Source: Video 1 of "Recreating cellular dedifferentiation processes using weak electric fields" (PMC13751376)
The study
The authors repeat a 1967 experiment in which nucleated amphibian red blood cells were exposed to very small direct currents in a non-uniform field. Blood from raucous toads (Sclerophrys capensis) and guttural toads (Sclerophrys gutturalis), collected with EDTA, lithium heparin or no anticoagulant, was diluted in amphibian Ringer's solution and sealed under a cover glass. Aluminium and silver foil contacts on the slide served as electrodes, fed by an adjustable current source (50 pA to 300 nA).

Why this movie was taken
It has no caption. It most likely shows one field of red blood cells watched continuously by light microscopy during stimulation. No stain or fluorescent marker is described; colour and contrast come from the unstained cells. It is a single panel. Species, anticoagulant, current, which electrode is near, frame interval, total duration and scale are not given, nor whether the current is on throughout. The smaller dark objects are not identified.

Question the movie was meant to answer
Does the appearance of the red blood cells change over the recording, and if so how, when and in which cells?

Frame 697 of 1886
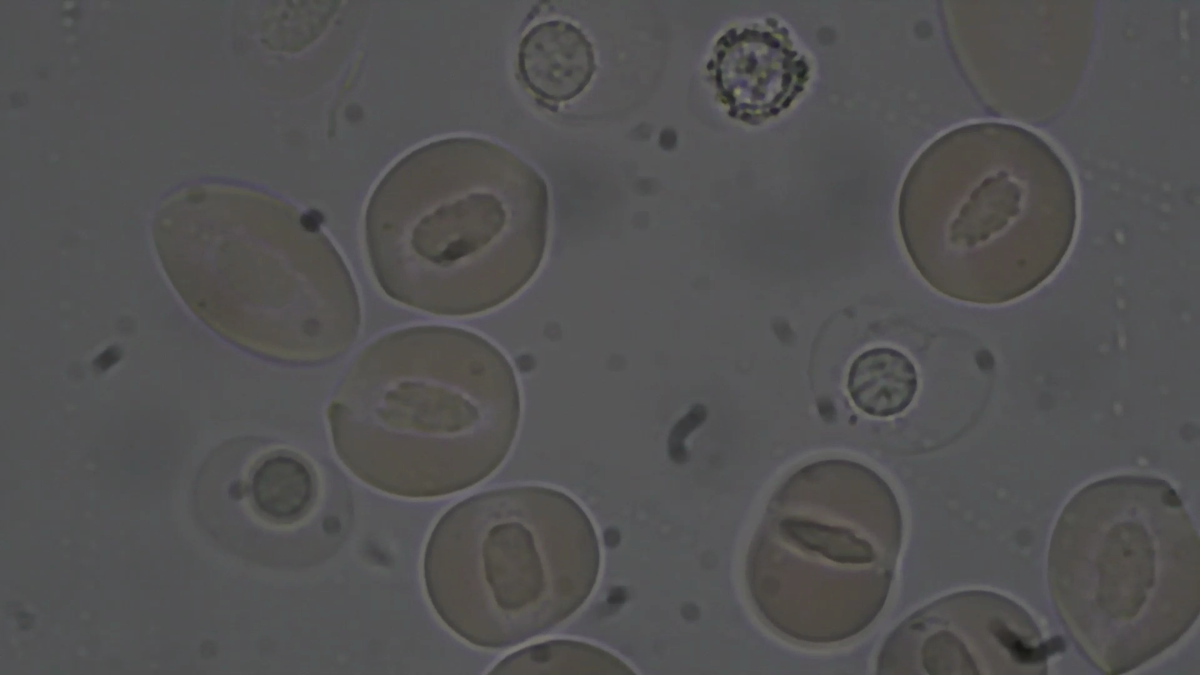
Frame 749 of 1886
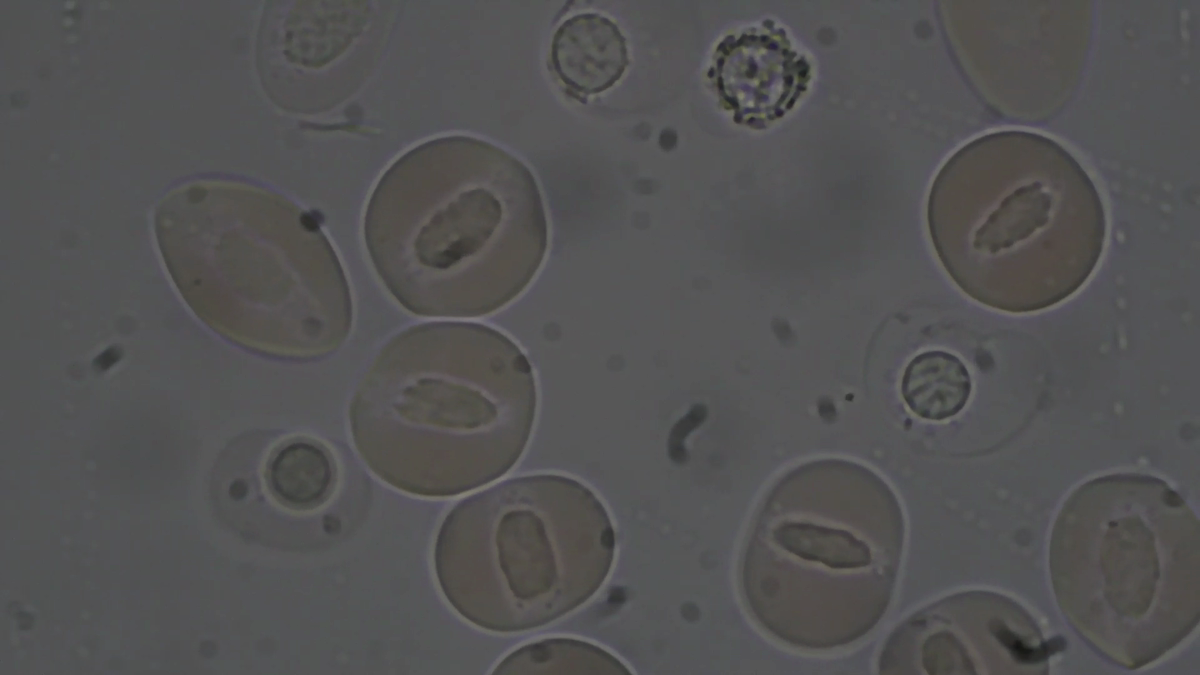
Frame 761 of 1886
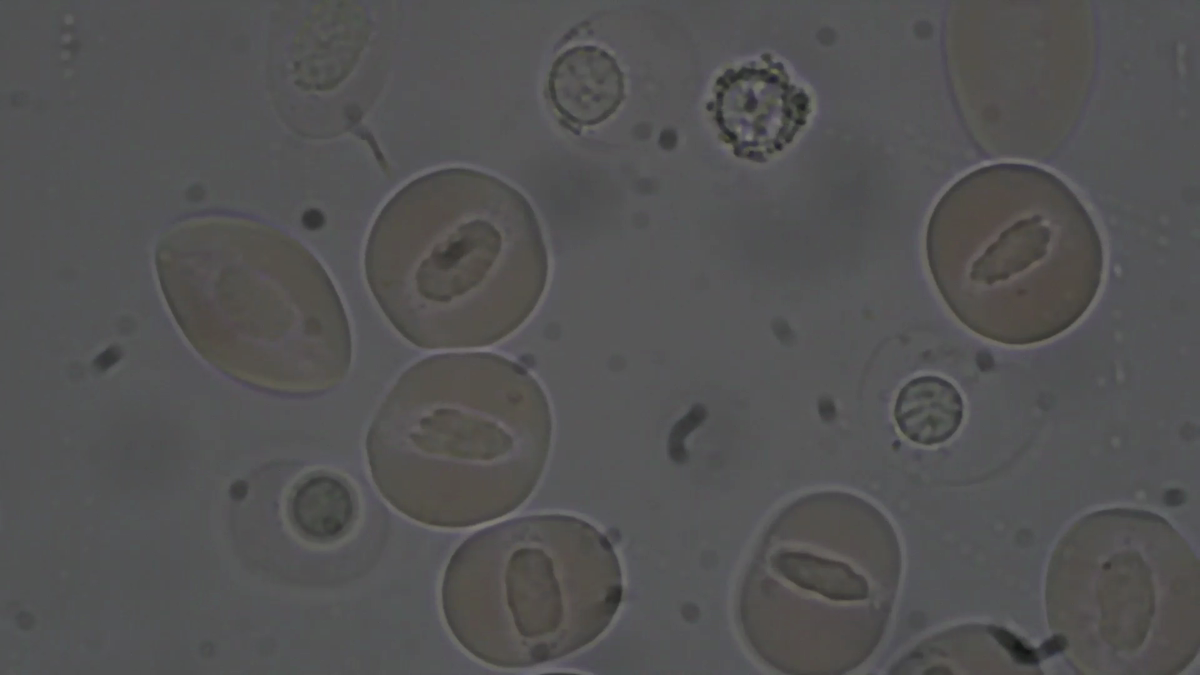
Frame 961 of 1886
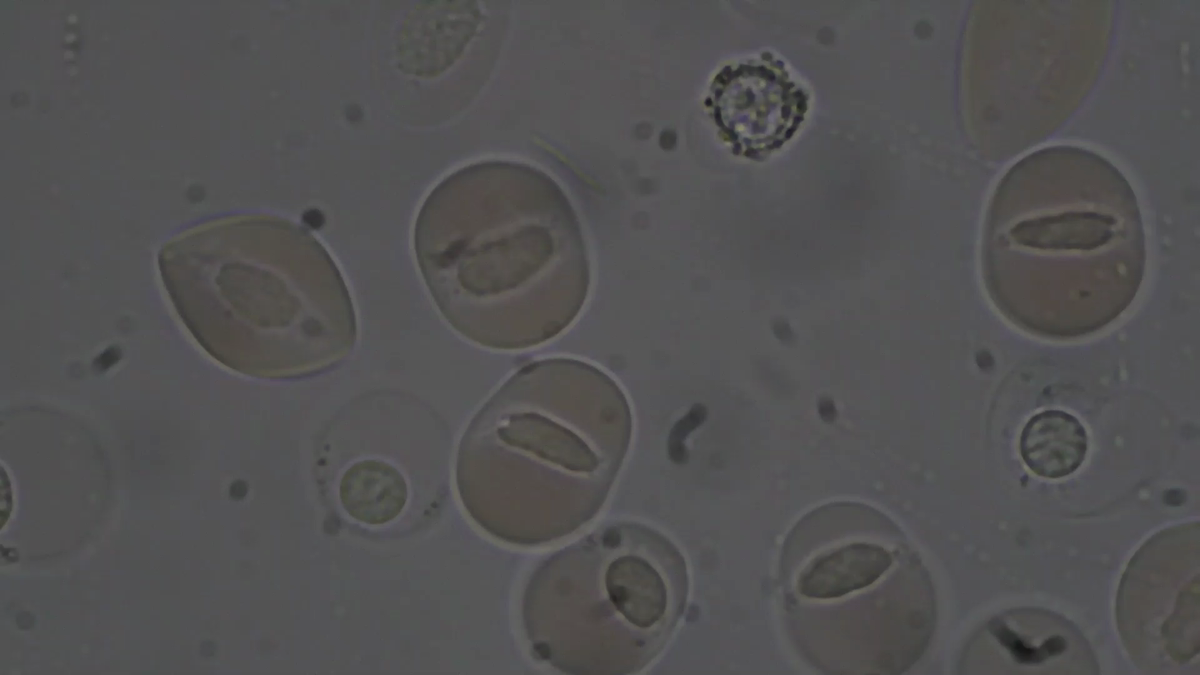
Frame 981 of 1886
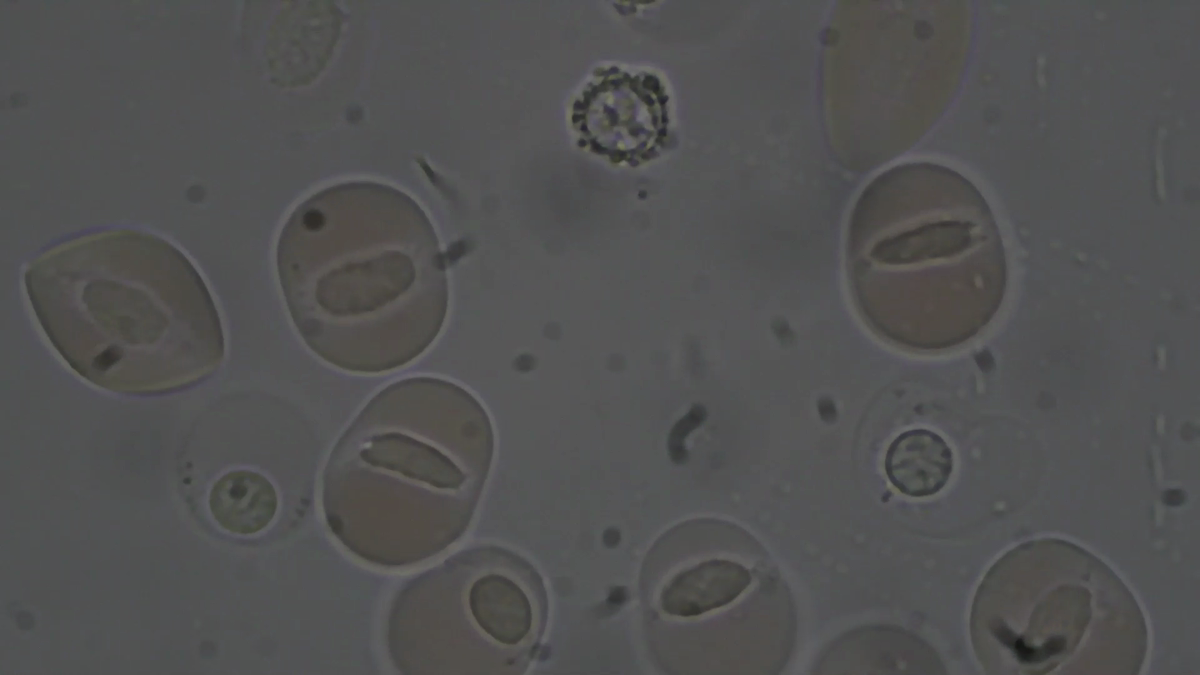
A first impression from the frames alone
The long axis switches to lie across the nucleus. Seen: cells that had rounded go on to elongate perpendicular to a slimming nucleus, in at least four cells at different times (593-697, 808-1023, 808-1077, 1615-1885). Plain osmotic rounding should stop at a circle. Inference: the nucleus with its tip links acts as a chord that holds the rim inward while cytoplasm bulges on either side. Alternatives are cortical contraction in a belt around the nucleus, or tilt.

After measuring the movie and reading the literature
Rounding toad blood cells overshoot, elongating across nucleus
In all six toad red blood cells that could be measured well, rounding does not stop at a circle: each cell keeps shortening along its nucleus until its long axis lies across it, for reasons this movie cannot settle.

What cannot be tested comes first. The proposed cause, links at the nuclear tips pulling the rim inward, needs laser cutting, labels, drugs or z-stacks, and this file offers none. The one natural test went against it. In cell D the oblong shape persisted while the nucleus moved from 14 to 31 pixels off centre, and when the cell finally relaxed it did not spring outward along the nuclear axis. Its other axis shrank (late outlines approximate).

The observation itself is solid. Toad red cells are flat ovals with an oval nucleus along the long axis. In six of six well-measured cells, the ratio of cell length along the nucleus to length across it falls from 1.2-1.45 through 1 to 0.77-0.84. Crossings run from about frame 503 to 1393, so this is not one stage or focus event. Two weaker cells agree but are not counted. The holdout changes smoothly from 215x152 to 175x176 to 146x189 pixels, with less than 1 pixel scatter.

The wording needs care. Beyond the circle, cells mainly keep shortening along the nucleus, by 22-29 pixels. They widen by 7-17 pixels in five of six, and not in cell A. Rim perimeter falls by 3% or less in five of six and by 5.9% in A. On average the rim facing the nuclear tips is flatter than on an equal ellipse in six of six cells; both tips are flatter in 28 of 35 cell-frames. The nucleus slims and lengthens in six of six. My earlier tracings showed it shortening in A and B, but they had cut off its tips. Lengthening argues against tilt that foreshortens this axis.

A constraint along the nuclear axis, active or passive, is my leading reading at about 0.4; tension-bearing tip links at about 0.2. Out-of-plane folding of the marginal band, modelled for platelets in PMC5860797, is close behind and fits cell A and the missing recoil. Many cells later become pale ghosts, so I infer an injury sequence; the shape alone is no sign of dedifferentiation. There is no movie without current, so the current's role is unknown.

The source text reports only rounding. Its stage figures were not supplied and could not be opened, so an example may be pictured there. Searches found no description of the switch, but the older erythrocyte cytoskeleton literature was not returned. What remains new, provisionally, is the switch in six cells of one movie.

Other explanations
1. Out-of-plane (saddle) folding of the marginal band, as modelled for platelets (PMC5860797). For: perimeter falls in all six, most in A, where the across axis does not grow; no recoil is needed. Against: across grows in 5 of 6 with perimeter loss of 3% or less. About 0.3.
2. Tilt. Pitch that shortens the nuclear axis should shorten the nucleus; it lengthens in 6 of 6. Roll about that axis could slim the nucleus but not shorten the cell along it. Sole cause about 0.05; a nucleus starting pitched and levelling is not excluded as a cause of its apparent lengthening.
3. Contractile belt around the nucleus: fits parallel sides, untested. About 0.12.
4. Swelling with a stiff nucleus or anisotropic membrane skeleton and no tip links: fits the missing recoil; untested. About 0.1, overlapping with a passive constraint.
5. Neighbour contact: axis follows each cell's own nucleus; F and B have few or brief contacts. About 0.03.
6. Segmentation, focus or display artefact: excluded for the switch by direct viewing and repeatability.

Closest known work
Nearest opened: PMC5860797 (passages), a platelet model in which the marginal band coils to a saddle on activation; it also cites invertebrate erythrocytes that go from disc to rounded. Same: hoop-and-cortex mechanics of rounding blood cells. Different: no nucleus as a reference axis and no ellipse to circle to cross-ellipse switch in the passages read. What is left as new is the switch itself, in six cells.
PMC13751376 (source, opened in full text): same movie, rounding only.
PMC13762588 (passages): marginal bands support elliptical shape; no overshoot in passages returned.
PMC9687212 (passages): newt erythrocyte marginal band at the equator; no swelling sequence in passages returned.
PMC10097772 (not opened, abstract opening): electroporated erythrocytes swell and lyse.
From memory, untested: older work on marginal bands and toad erythrocyte cytoskeleton; searches did not return it.

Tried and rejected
- Recoil test: came out against the tether in D, the one cell followed; C late cell outlines failed.
- First nuclear tracings cut off tips in A and B and failed for width in C; redone with a freer contour.
- Frame artefacts: no identical consecutive kept frames, maximum grey 144; large frame differences at stage or focus jumps.
- Haemoglobin absorbance: roughly steady but noisy in C, D and F through the switch; not used as thickness.
- Marginal band inside the cells: not resolved.
- First responder as a non-switching control: rejected, it also ends 154x175. No non-switching control cell was found, and there is no no-current movie.

